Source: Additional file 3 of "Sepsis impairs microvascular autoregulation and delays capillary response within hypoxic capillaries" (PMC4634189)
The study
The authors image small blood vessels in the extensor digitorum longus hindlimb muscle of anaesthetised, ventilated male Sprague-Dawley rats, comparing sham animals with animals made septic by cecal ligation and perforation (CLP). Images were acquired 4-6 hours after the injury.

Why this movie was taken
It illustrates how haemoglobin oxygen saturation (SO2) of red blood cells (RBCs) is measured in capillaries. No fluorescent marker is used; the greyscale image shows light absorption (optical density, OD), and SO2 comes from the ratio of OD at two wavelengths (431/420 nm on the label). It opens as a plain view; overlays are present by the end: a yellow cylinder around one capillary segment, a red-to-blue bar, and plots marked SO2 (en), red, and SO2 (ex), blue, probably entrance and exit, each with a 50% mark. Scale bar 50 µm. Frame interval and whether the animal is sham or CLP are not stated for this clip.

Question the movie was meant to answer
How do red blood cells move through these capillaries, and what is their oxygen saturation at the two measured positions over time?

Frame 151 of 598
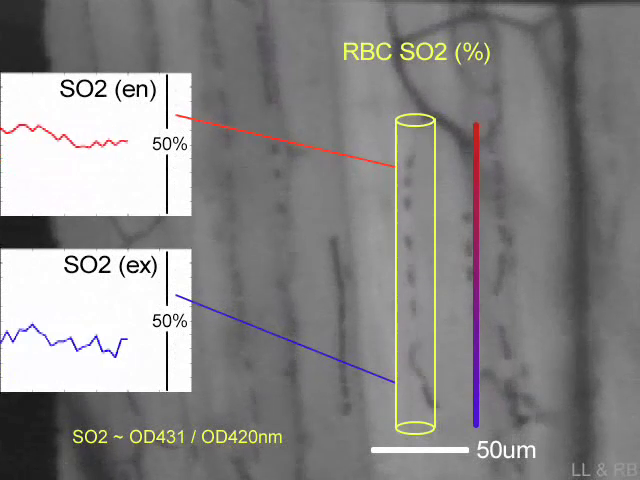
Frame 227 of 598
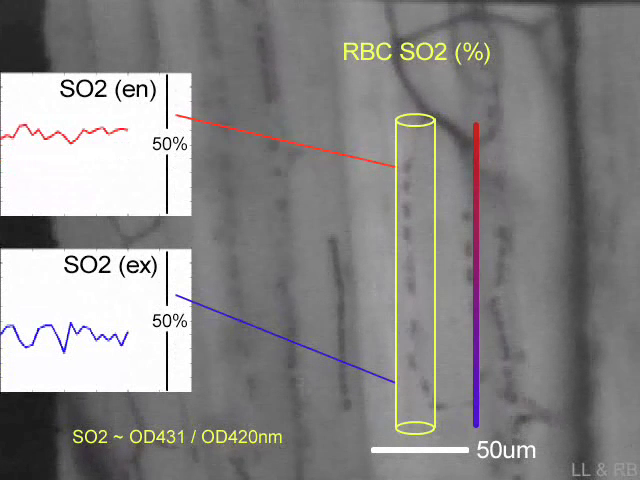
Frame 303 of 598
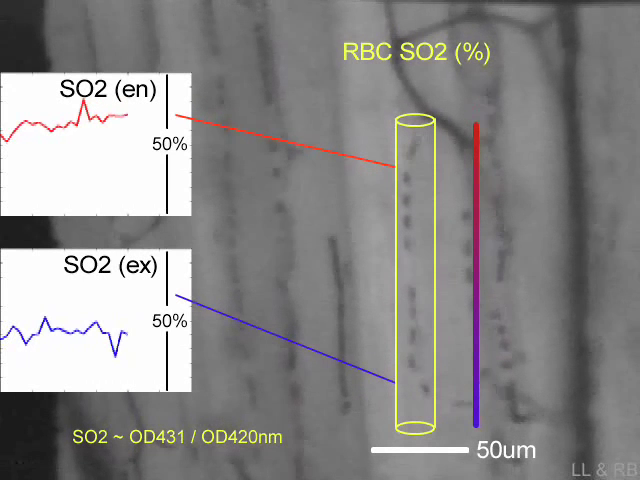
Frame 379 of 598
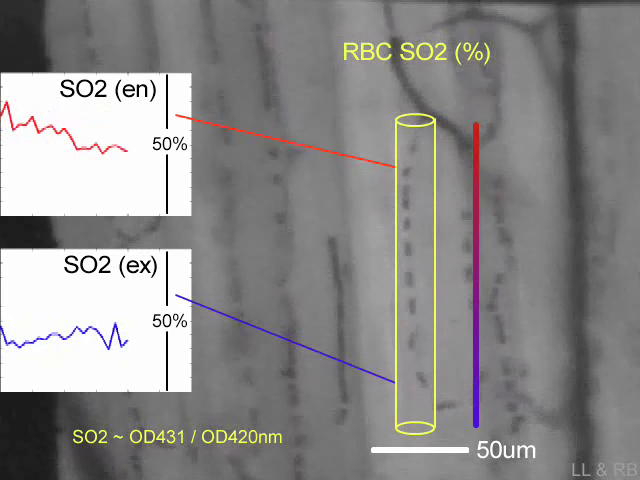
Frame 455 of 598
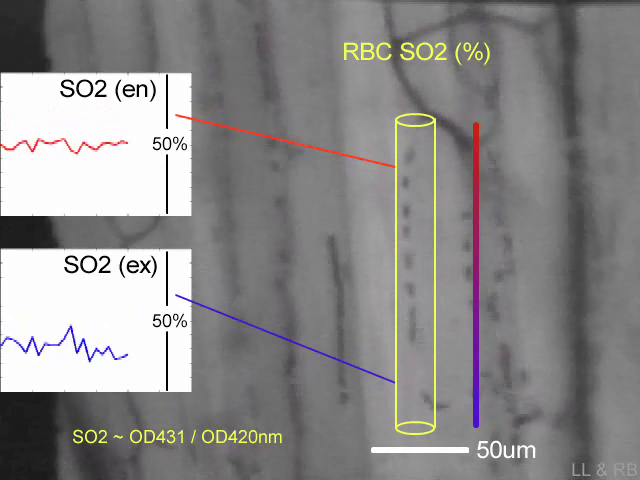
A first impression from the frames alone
The oxygen drop along the segment does not grow when RBCs take several times longer to cross it. Seen: RBCs slow from about 5 µm per frame to near 1 at the slowest, while spacing stays near 65 cells per mm. The entrance-exit drop still averages only about 14-22 points (axis assumed 0-100%). Established: if the fibres drew oxygen at a constant rate, longer transit should make each cell lose more. Inference: oxygen release from this segment falls roughly in proportion to RBC supply. Fibres may be drawing on other vessels, local consumption may have become supply-limited, or RBCs may be near equilibrium with a tissue PO2 set by the surrounding network. This is the most consequential pattern in the clip.

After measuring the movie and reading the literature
Slower cells lost no more oxygen, one capillary
In one muscle capillary of one septic rat, during one slowing of flow, red cells that took about three times longer to cross a 0.11 mm stretch did not on average lose more oxygen there, because both the oxygen they arrived with and the oxygen they left with fell together; why this happened is untested.

First, what could not be tested: single-cell pairing, tissue oxygen, other capillaries and shams. Everything below is one capillary, one animal, one slowing, 157 autocorrelated points; the other movie is the same clip without saturation.

The clip shows a capillary in hindlimb muscle of a septic rat five hours after injury. Saturation is plotted at two points about 112 µm apart. The first reader noticed that when cells slow down, the oxygen lost between the points does not grow.

Over the whole clip that holds. My kymograph agrees with the authors' plotted velocity (r 0.97-0.98). Cells slow from about 150 to 44 µm/s in window means, transit goes from 0.64 to 2.31 s, and spacing stays near 60 per mm. The saturation axis is linear. Pairing entrance with exit one transit later, the drop is 18.7 points at 0.70 s and 17.5 at 2.12 s; slope -2.2 points per second, interval -6.4 to 2.8, or -9.6 to 7.0 with longer blocks. Withdrawal at the fast-flow rate, 28 points per second, would have emptied the cells: predicted exit -15%, observed 26%.

It does not hold everywhere. Within frames 82-340 the drop rose with transit, 29.6 points per second, r 0.36. The drop also wanders from 12.5 to 29 points across windows. "Constant drop" is therefore wrong; the average survives because entrance and exit fall together, by 13 and 11 points per second of transit. At matched entrance saturation slower cells lost more, by about 9 points per second.

What sets the exit is inferred. With transit in the model, exit follows entrance with slope 0.12 (-0.09 to 0.27), and a 10-point rise at the entrance in fast flow was not seen at the exit. That favours exchange with surrounding tissue and vessels, which theory says is quick, 0.12-0.21 s. Against it, without transit the slope is 0.48 (0.23-0.72), and the two predictors are collinear. A fixed optical offset plus resting consumption, or a drift coincident with the slowing, remain open. Supply-limited or nitric oxide-inhibited respiration is possible, but nothing here singles it out.

In the parts I read, the paper shows the traces and a mean extraction of 39% in septic animals, close to 31-41% here, but does not relate the drop to transit. The nearest opened work, PMC5932636, already holds the principle; a related model, PMC6160581, finds the drop strongly correlated with transit, unlike this capillary. What is left is a caution against reading the drop as local consumption, and a modest result.

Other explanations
1. Fixed optical or calibration offset between the two sites plus ordinary resting consumption (about 0.25). For: one a, b calibration is described; the exit lies at a bend and the entrance near a larger vessel; drop at matched entrance rises with transit. My resting-use estimate (textbook VO2, 1000-2000 µm2 tissue per capillary, about 7 cells in the segment; inference) is roughly 7-15 points/s, so its low end is only marginally disfavoured by the widest interval (upper 7.0). Against: an offset does not explain entrance rising 10 points with no rise at the exit.
2. Slow drift or an upstream change coincident with slowing (about 0.2): one episode, cannot be excluded.
3. Supply-limited or NO-inhibited respiration (about 0.1). For: the paper argues NO damps O2 consumption in this model. Against: exit stays near 26%, so cells are not emptied; nothing here singles it out.
4. Constant consumption fed by this segment with no offset: unlikely (under 0.05). Fast flow gives 28 points/s, which predicts slow-phase exit of -15% against 26% observed. It does fit the rise of the drop inside frames 82-340.
5. Exit trace mostly noise or floor: rejected as a whole, exit noise SD about 3 points against a 41 to 26% change, but noise weakens short-time pairing.

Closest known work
Nearest: PMC5932636 (opened, passages), theory that saturation differences within and between capillaries decay in 0.12-0.21 s by diffusive interaction, so transit time does not alone set exit saturation. Same idea; it is brain-parameter modelling. What is left as new is only one measured muscle capillary followed for 20 s.
PMC4634189 (source, opened): the traces and group extraction ratio; no drop-versus-transit test found.
PMC6160581 (opened, passages): modelled networks; saturation drop correlates strongly with transit (r 0.81-0.88), which goes against this capillary, though it varies less than transit; supplied territory grows with saturation and flow.
PMC8217830 (opened, passages): rat EDL, imposed local O2 changes capillary SO2; no entrance-exit transit test.
PMC10165549 (opened, passages): review; extraction = 1-exp(-DO2/(beta*Q)), more extraction at lower flow.
Ellis 2002 and Bateman 2008 (same group, capillary extraction and local consumption in sepsis) are cited in a check, did not turn up in my searches, were not read, and may contain related plots.

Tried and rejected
Half-clip fits (printed slope first, then intercept): for frames 82-340 the slope is 29.6 points/s with intercept -1.4; for 340-600 slope -0.6, intercept 19.1; for 400-600 slope -4.3, intercept 26.5. So where observation_details speaks of the fit order, read +29.6 points/s as the slope in frames 82-340. No interval was computed for it; the transit range there is narrow and entrance SO2 rose in the same window.
Entrance-to-exit lag in filtered traces: no peak at the transit time; frames 82-340 even gave -0.35 at 1.4 s and the later part -0.25 at 0.6 s. This does not support transmission of brief entrance changes, but noise makes it weak.
R2 of drop on entrance 0.40 against 0.02 on transit is partly built in, since entrance is a term of the drop.
Release against SR is partly built in, since release contains SR.
Recovering the two wavelengths from colour: failed, channels agree within a few percent and do not follow SO2.
Automatic reading of V and density near the black labels failed (repeat SD 16-20 px); V re-read left of the label (0.6 px), density from SR/V and peak counts.
Pairing is of 0.1 s points, not verified single cells; kymograph speed slightly misfits the upper third in fast flow.

